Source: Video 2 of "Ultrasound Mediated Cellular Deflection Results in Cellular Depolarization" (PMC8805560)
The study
The authors film cultured cells with high-speed digital holographic microscopy, model membrane mechanics and voltage under ultrasound, and make patch clamp recordings, to ask how ultrasound acts on cells.

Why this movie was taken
It is the representative neuron recording; Video S1 is the HEK293 counterpart. Rat primary neurons (embryonic day 18, cultured 10–12 days) sit on a coverslip at 37 °C, with a 6.72 MHz transducer about 2 mm below. No fluorescent marker is described for this imaging: the images are reconstructed from the phase of light transmitted through the cell. Acquisition was 40,000 frames per second, field of view 60.5 × 60.5 µm. The recording lasts 100 ms: 25 ms baseline, 50 ms ultrasound, 25 ms afterwards. Playback is greatly slowed. Panel layout, colour scale and any title cards are not described.

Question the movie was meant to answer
Does the neuron's membrane profile change between baseline, ultrasound and afterwards, and if so, where and by how much?

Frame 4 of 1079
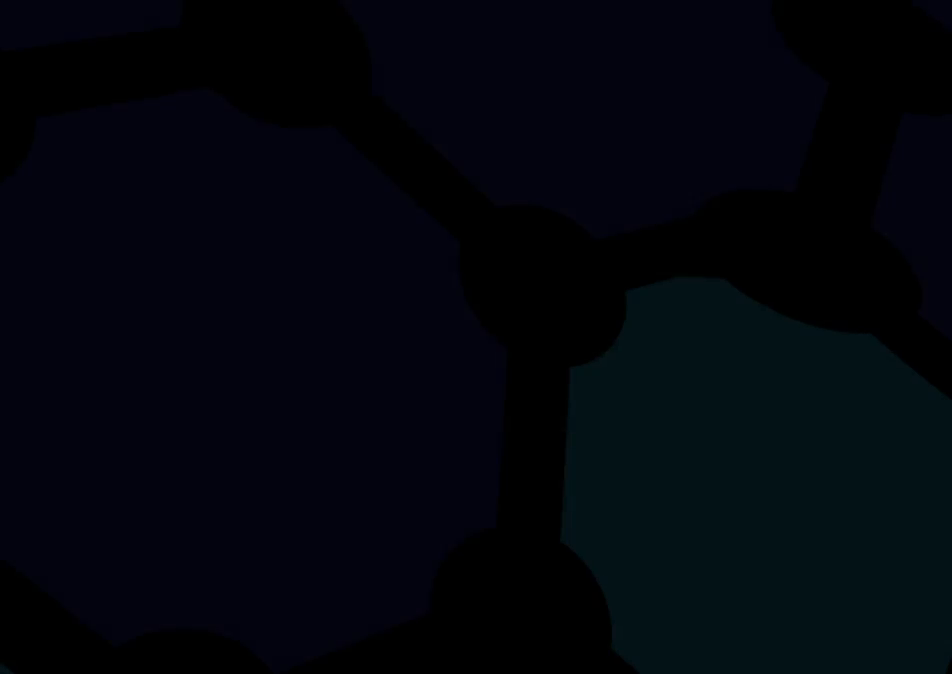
The system is a rat cortical or hippocampal-type neuron (the region is not stated), taken from the embryo and grown for 10-12 days, long enough for such cells usually to have axons, dendrites and early synapses. Its lipid bilayer separates charge and holds the resting voltage, while the actin-spectrin cortex beneath anchors it and resists bending and stretch. Pushing on this composite could change its tension, area or capacitance, or open mechanosensitive channels, and so shift the voltage.

The experiment tests the mechanical step by applying 50 ms of 6.72 MHz ultrasound between two 25 ms rest periods. Phase reports the cell's optical thickness, so a phase change could mean membrane displacement, but also a change in refractive index or focus. Each 25 µs sampling interval spans about 168 acoustic cycles, so the recording can follow slower net deflection, probably from radiation force or streaming, but not each pressure cycle.

The neuron's state cannot be read yet. The flat polygons joined by bars and rounded nodes lack the graded thickness of a soma and its neurites, so this is probably a title graphic; the network is not evidence of neurites or cortex. The resting profile must come from later frames.

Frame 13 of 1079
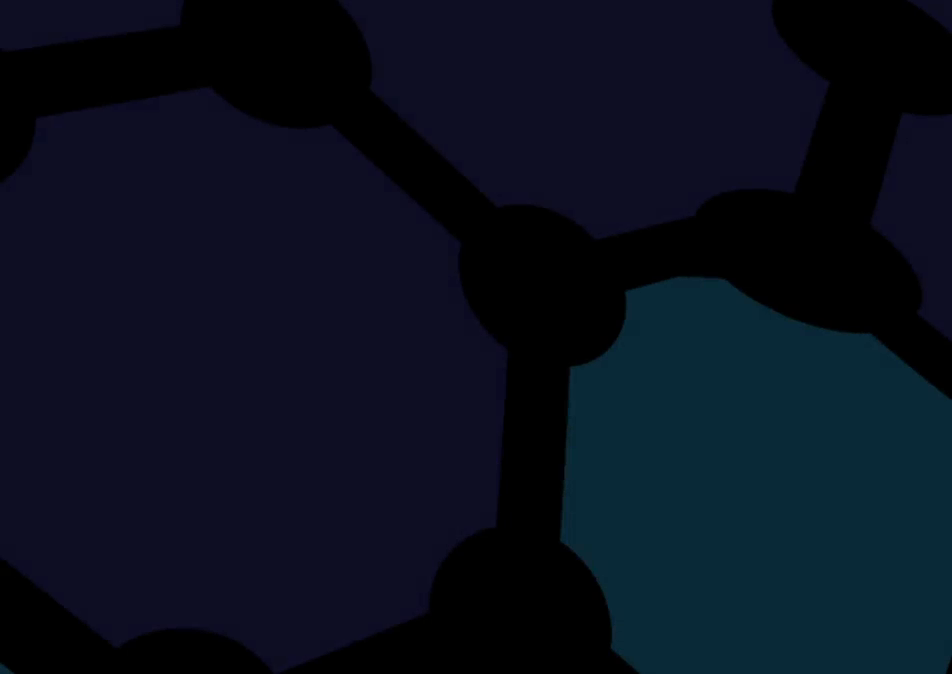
The neuron is still not on view, so nothing can yet be said about its resting membrane or its response to ultrasound. The polygons only brighten together while every boundary stays fixed, which is a title graphic fading in and supports the earlier reading; the brightening is not a rise in optical phase.

A real mechanical response should look different. A neuron is held to the coverslip by its adhesions, and its soma is thicker than its neurites, so a net push would probably move the freer upper membrane unevenly and give a graded phase change across the cell. It should also follow the 50 ms ultrasound period, with any lag or slow recovery reflecting viscous drag from the cytoplasm and cortex. None of this can be tested until the baseline recording appears.

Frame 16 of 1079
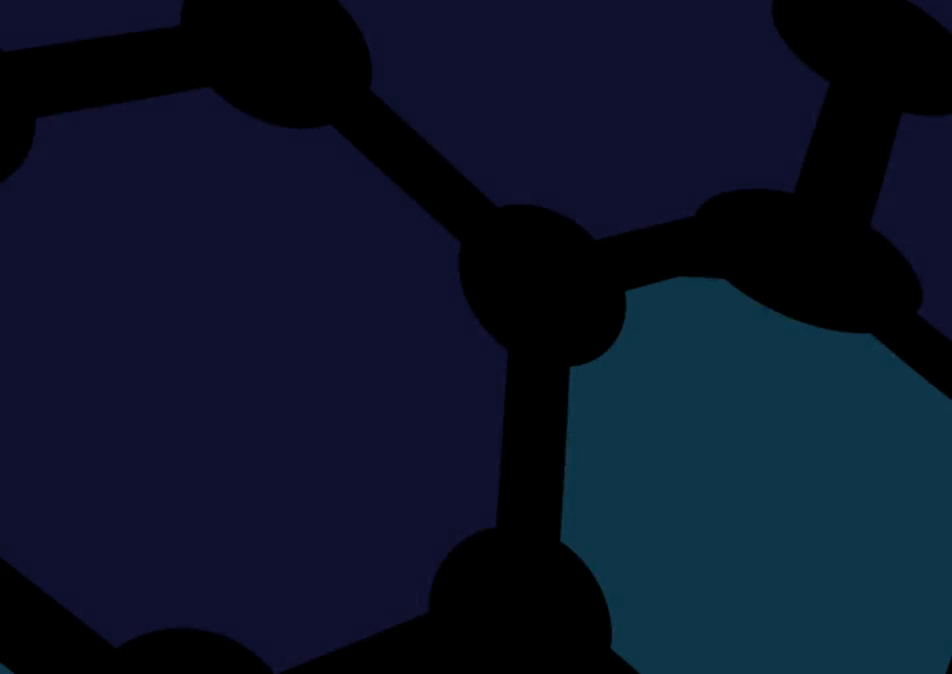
The neuron has still not appeared, so this interval shows no change in its membrane and should not be counted as part of the 25 ms baseline. The title graphic only continues to brighten evenly behind fixed outlines, as before.

When the cell does appear, its resting membrane will probably not be perfectly still. Thermal undulations and cortical activity move cell membranes by small amounts, and in other work action potentials have been linked to nanometre-scale membrane displacement lasting milliseconds. The baseline therefore sets the level that an ultrasound effect must exceed. A deflection that begins with the ultrasound and lasts through the 50 ms would point to direct acoustic loading, whereas brief, delayed movements could instead accompany firing, which phase images alone cannot confirm.

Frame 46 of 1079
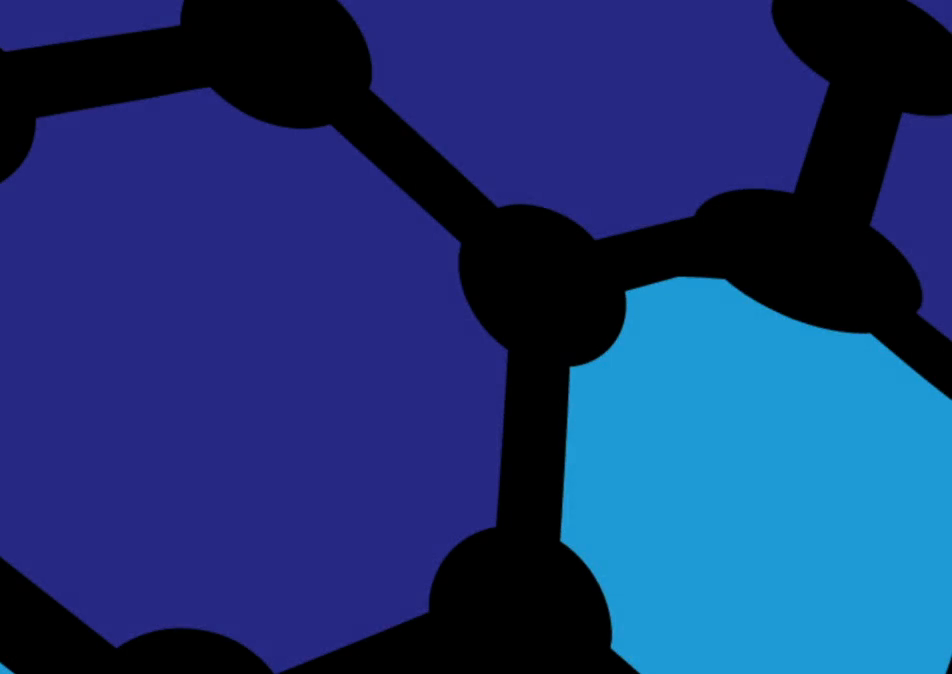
The neuron remains off screen, so its membrane still has no measured resting state and neither baseline nor ultrasound can be assigned to this interval. The title graphic brightens to a near plateau behind unmoving outlines, which fits a fade-in reaching its end.

Once the cell appears, where it moves will matter as much as how far. A bilayer tolerates only a few percent of area stretch before rupturing, but neurons, like other cells, hold spare membrane in folds and small invaginations. A gentle deflection would therefore probably flatten some of that reserve before it stretched the lipid much. If effective membrane area or thickness did change, capacitance would change too, and charge already held across the membrane would briefly shift the voltage even with no channel opening. Phase could support the deflection, but only electrical recording can show the voltage change.

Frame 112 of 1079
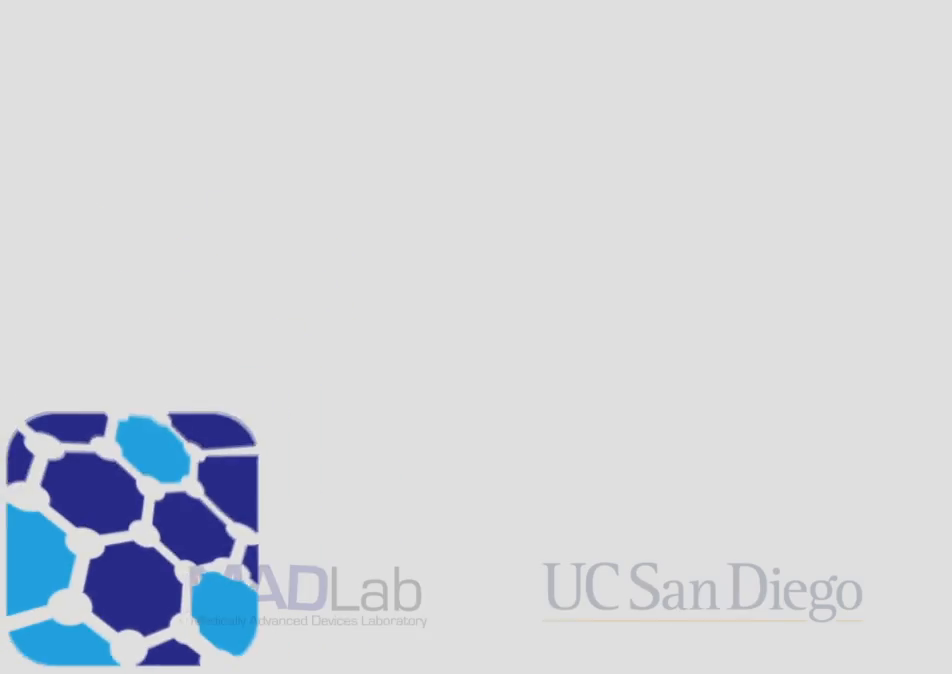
The neuron has still not been shown, so its membrane has no baseline or ultrasound response to report. The polygon network shrinks into the emblem of the laboratory that made the movie, with its name and university appearing beside it. This settles the earlier reading: the network is a logo, and its shrinkage is not a cell contracting.

When the recording starts, the speed of any deflection will matter as well as its size. If stretching raised the membrane's capacitance faster than charge could leak through resting channels, the inside would become less negative, a depolarization. Neuronal membranes typically recharge over roughly 10-20 ms, so a deflection held for the full 50 ms would probably lose much of that purely capacitive shift before the ultrasound stopped, and relaxation afterwards could push the voltage the other way. The onset and offset are therefore the moments to watch.

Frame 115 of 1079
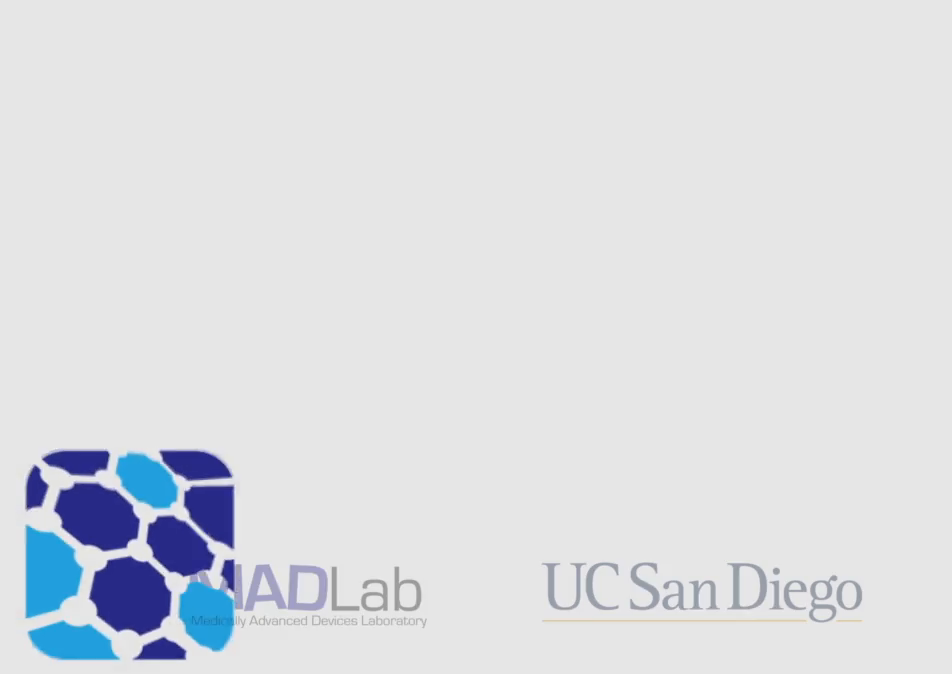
The neuron is still not on view, so its membrane shows neither a resting profile nor a response here. The laboratory emblem only keeps shrinking while the names beside it grow clearer, so this interval belongs to the title sequence and not to the 25 ms baseline.

When the cell appears, the spread of any deflection will help to explain it. In other work, membrane tension did not spread over micrometres within minutes in HeLa cells, where proteins anchored to the cortex probably hinder lipid flow, yet it spread rapidly, within seconds, in retinal bipolar neurons, including their somas (PMC11580022). Seconds are still long beside a 50 ms exposure. If ultrasound loads the whole cell, separate regions should therefore move almost together at onset. A deflection that started in one patch and crept outward would instead suggest local loading or slower flow of membrane and cytoplasm. Mechanosensitive channels would then probably sense the tension around them more than a cell-wide average.

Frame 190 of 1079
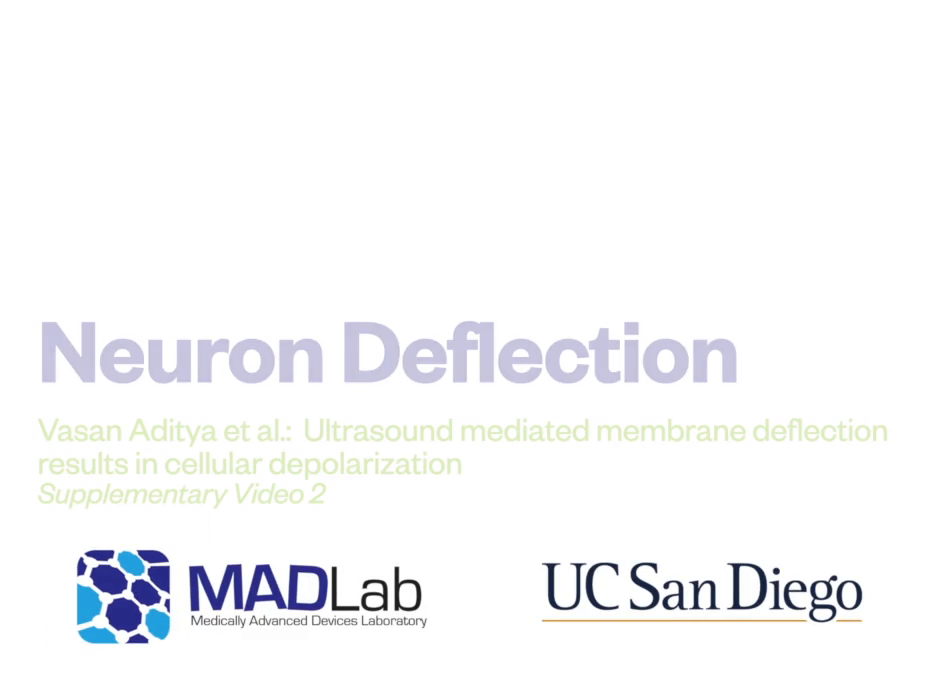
The neuron is still off screen, so its membrane has no measured profile, but the title card now confirms that this is Supplementary Video 2, "Neuron Deflection". Its paper title says that ultrasound deflects the membrane and so depolarizes the cell. That is the authors' conclusion; these phase images could support the deflection but not the voltage change.

Even a real depolarization need not make the neuron fire. Neurons usually start action potentials at the axon initial segment, where voltage-gated sodium channels are dense, so a shift produced at the soma would have to spread there and reach threshold before those channels inactivated. HEK293 cells have few such channels of their own. A similar deflection in both cell types would therefore point to general membrane mechanics, while any spiking would depend on the neuron's own channels.

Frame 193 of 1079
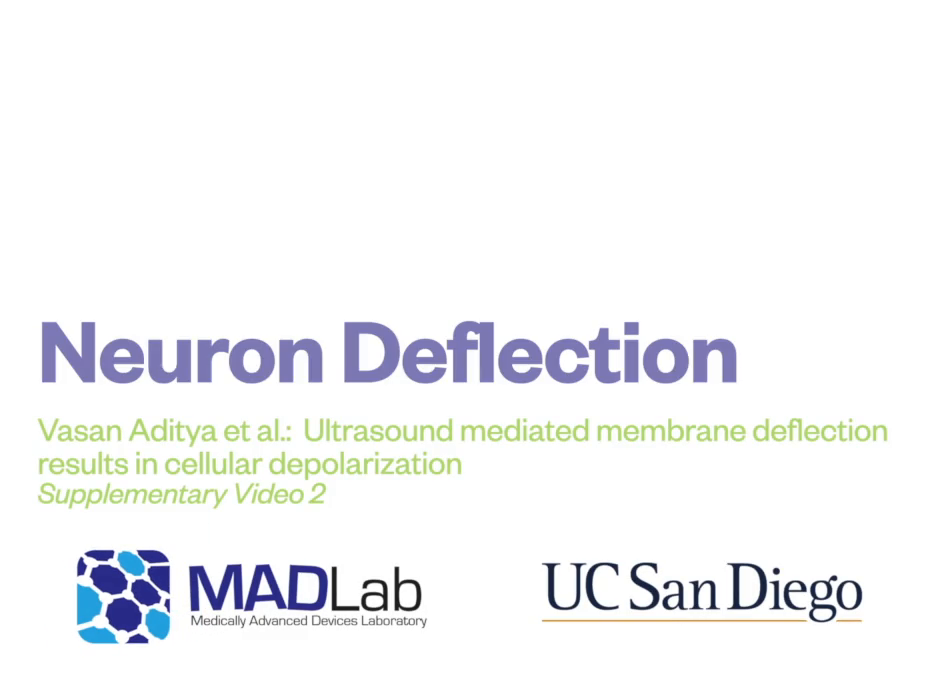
The neuron is still not on view, so its membrane shows no change and the 25 ms baseline has not visibly begun. Only the title lettering grows stronger, which says nothing about the cell.

Once the neuron appears, heating will be one alternative to weigh against mechanical loading. Absorbed ultrasound can warm the cell and medium, and in other work rapid warming raises membrane capacitance and depolarizes cells without any acoustic push (PMC5681563). Warming also lowers the refractive index of water, so it could alter phase without moving the membrane. Heat should build through the 50 ms exposure, affect cell-free medium as well, and probably fade only partly in the 25 ms afterwards. A change confined to the cell that rises soon after onset and reverses promptly would better fit deflection resisted by an elastic cortex.

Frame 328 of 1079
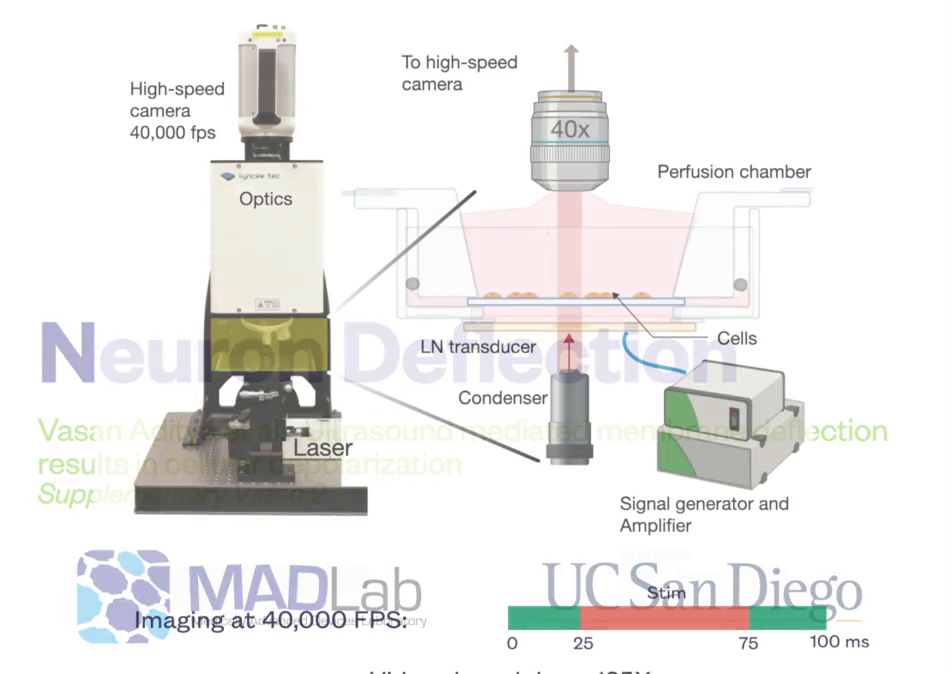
The neuron is still not on view, so its membrane has no resting profile or response yet, but the diagram replacing the title now shows how sound would reach it. The cells sit on a coverslip in a perfusion chamber, with the transducer beneath and the objective above, so ultrasound should enter through their attached side while the upper membrane faces fluid. The timeline places stimulation between 25 and 75 ms, matching the stated protocol.

At 6.72 MHz the wavelength in warm medium is about 0.23 mm, many times a neuron's height, so pressure should be nearly uniform across the cell. Lasting deflection would therefore probably come from momentum passed to membrane and fluid, perhaps altered by sound reflecting off the objective, rather than simple squeezing. Because light crosses the coverslip and whole cell, phase alone cannot separate upper-membrane movement from changes inside or below; cell-free regions will be an important control.

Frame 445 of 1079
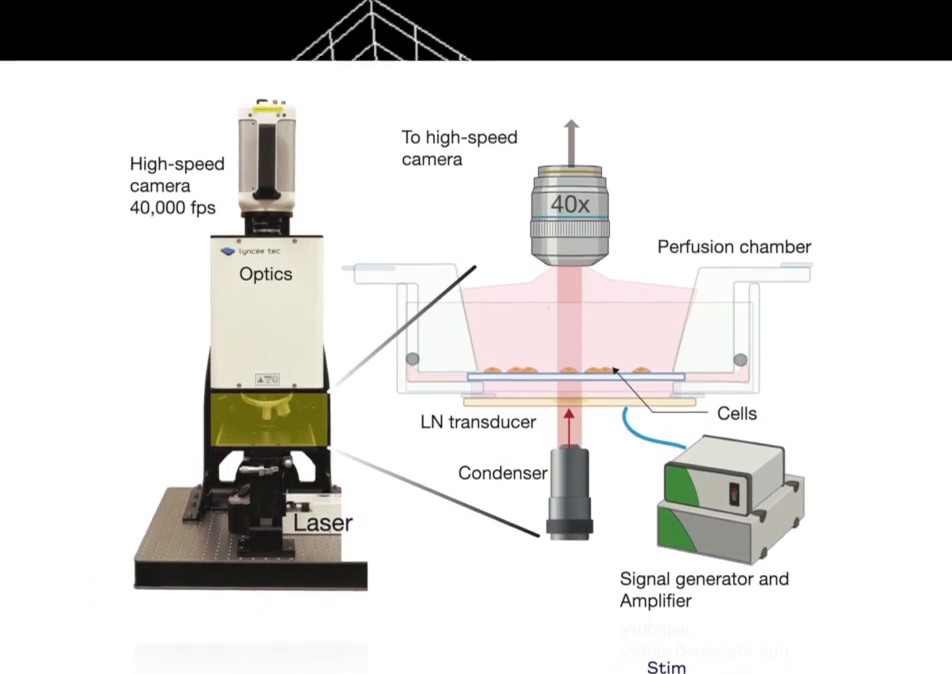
The neuron still shows no resting profile or response: the setup diagram is only sliding away, and its movement is not acoustic displacement. The corner of a wireframe entering on a dark panel is probably the axes of a three-dimensional plot, so the cell may soon appear as a surface whose height stands for phase or deflection.

Such a surface would need care, because its relief depends on what the cell contains as well as its shape. The soma holds a nucleus, generally stiffer than the surrounding cytoplasm, along with organelles and proteins that delay light by different amounts. If the plot shows total phase, the soma should form the main peak, and a small deflection could be hard to see against micrometres of cell height. If it shows change from baseline, peaks would mark where phase shifted, perhaps where membrane and cortex yield most, rather than where the neuron is thickest.

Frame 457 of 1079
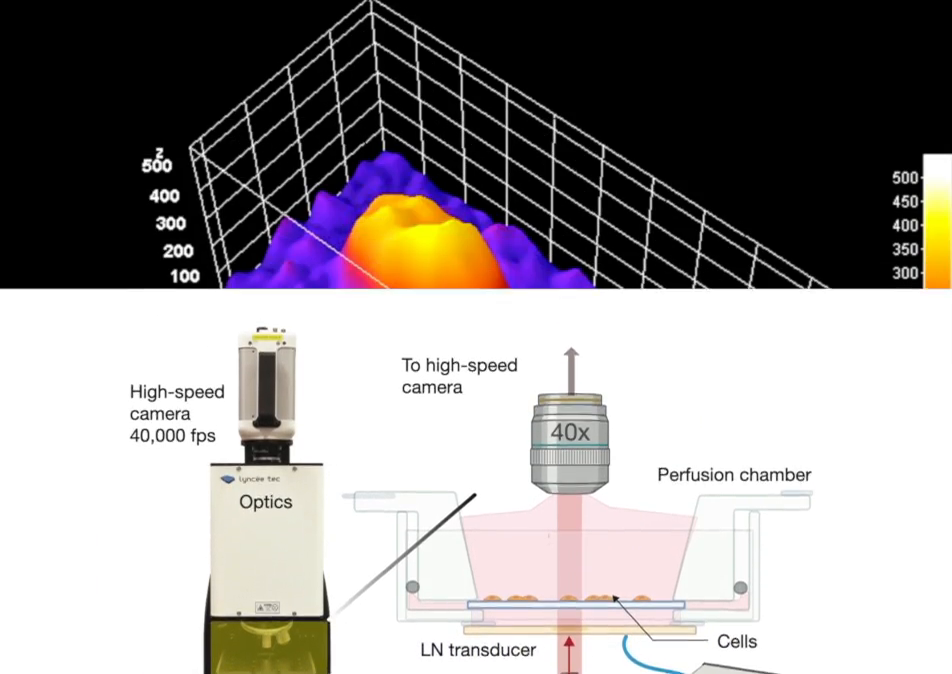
The neuron comes into view for the first time, probably as its soma: one broad, smooth peak rises from a low, uneven surface. The part uncovered so far holds its form as the diagram slides off, so no deflection is visible yet, and with no stimulus clock showing, it cannot be assigned to baseline.

The peak reaches roughly 400 or more on an axis running to 500, whose units are not visible. If these are nanometres of optical path, a cell body about 10 µm thick with a refractive index 0.03-0.04 above the medium would give 300-400 nm. The relief would then be total phase, not an ultrasound-induced change, though a difference map is not excluded. The slightly uneven crest could reflect nucleus and organelles as well as membrane shape. The lower bumps may be neurites, neighbouring cells or background phase noise, so they are not yet a clean cell-free control.

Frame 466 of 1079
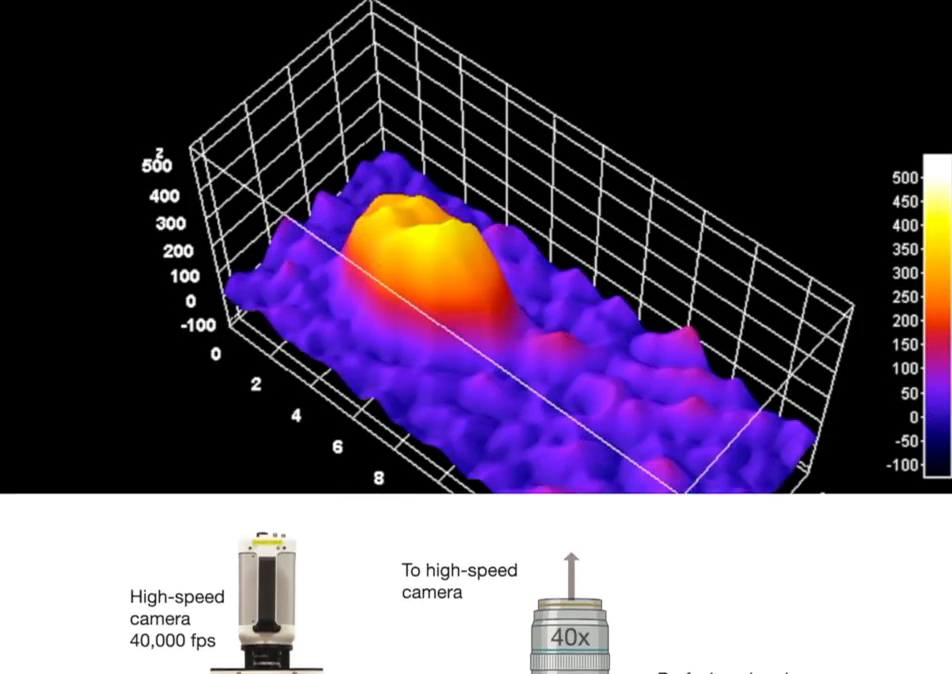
The neuron shows no deflection over this interval: the sliding diagram simply uncovers more of it, and both the peak and its surroundings keep the same form. Even the small bumps stay fixed, so the plot is probably held on a single moment, and this stillness does not show that the resting membrane is quiet.

The wider view supports a soma. The peak covers roughly 6-7 units along the marked axis, which would suit only a small neuronal cell body if those units are micrometres, and its flanks fall smoothly to values near zero. The low bumps, up to about 150, are scattered without a continuous process joining the soma, so no neurite can be traced; they could be thin neurites, debris or phase noise.

The scale extends below zero, which fits either a background-subtracted thickness map or a map of change. The baseline should decide: total phase would keep the peak before ultrasound, whereas a change map should be nearly flat.

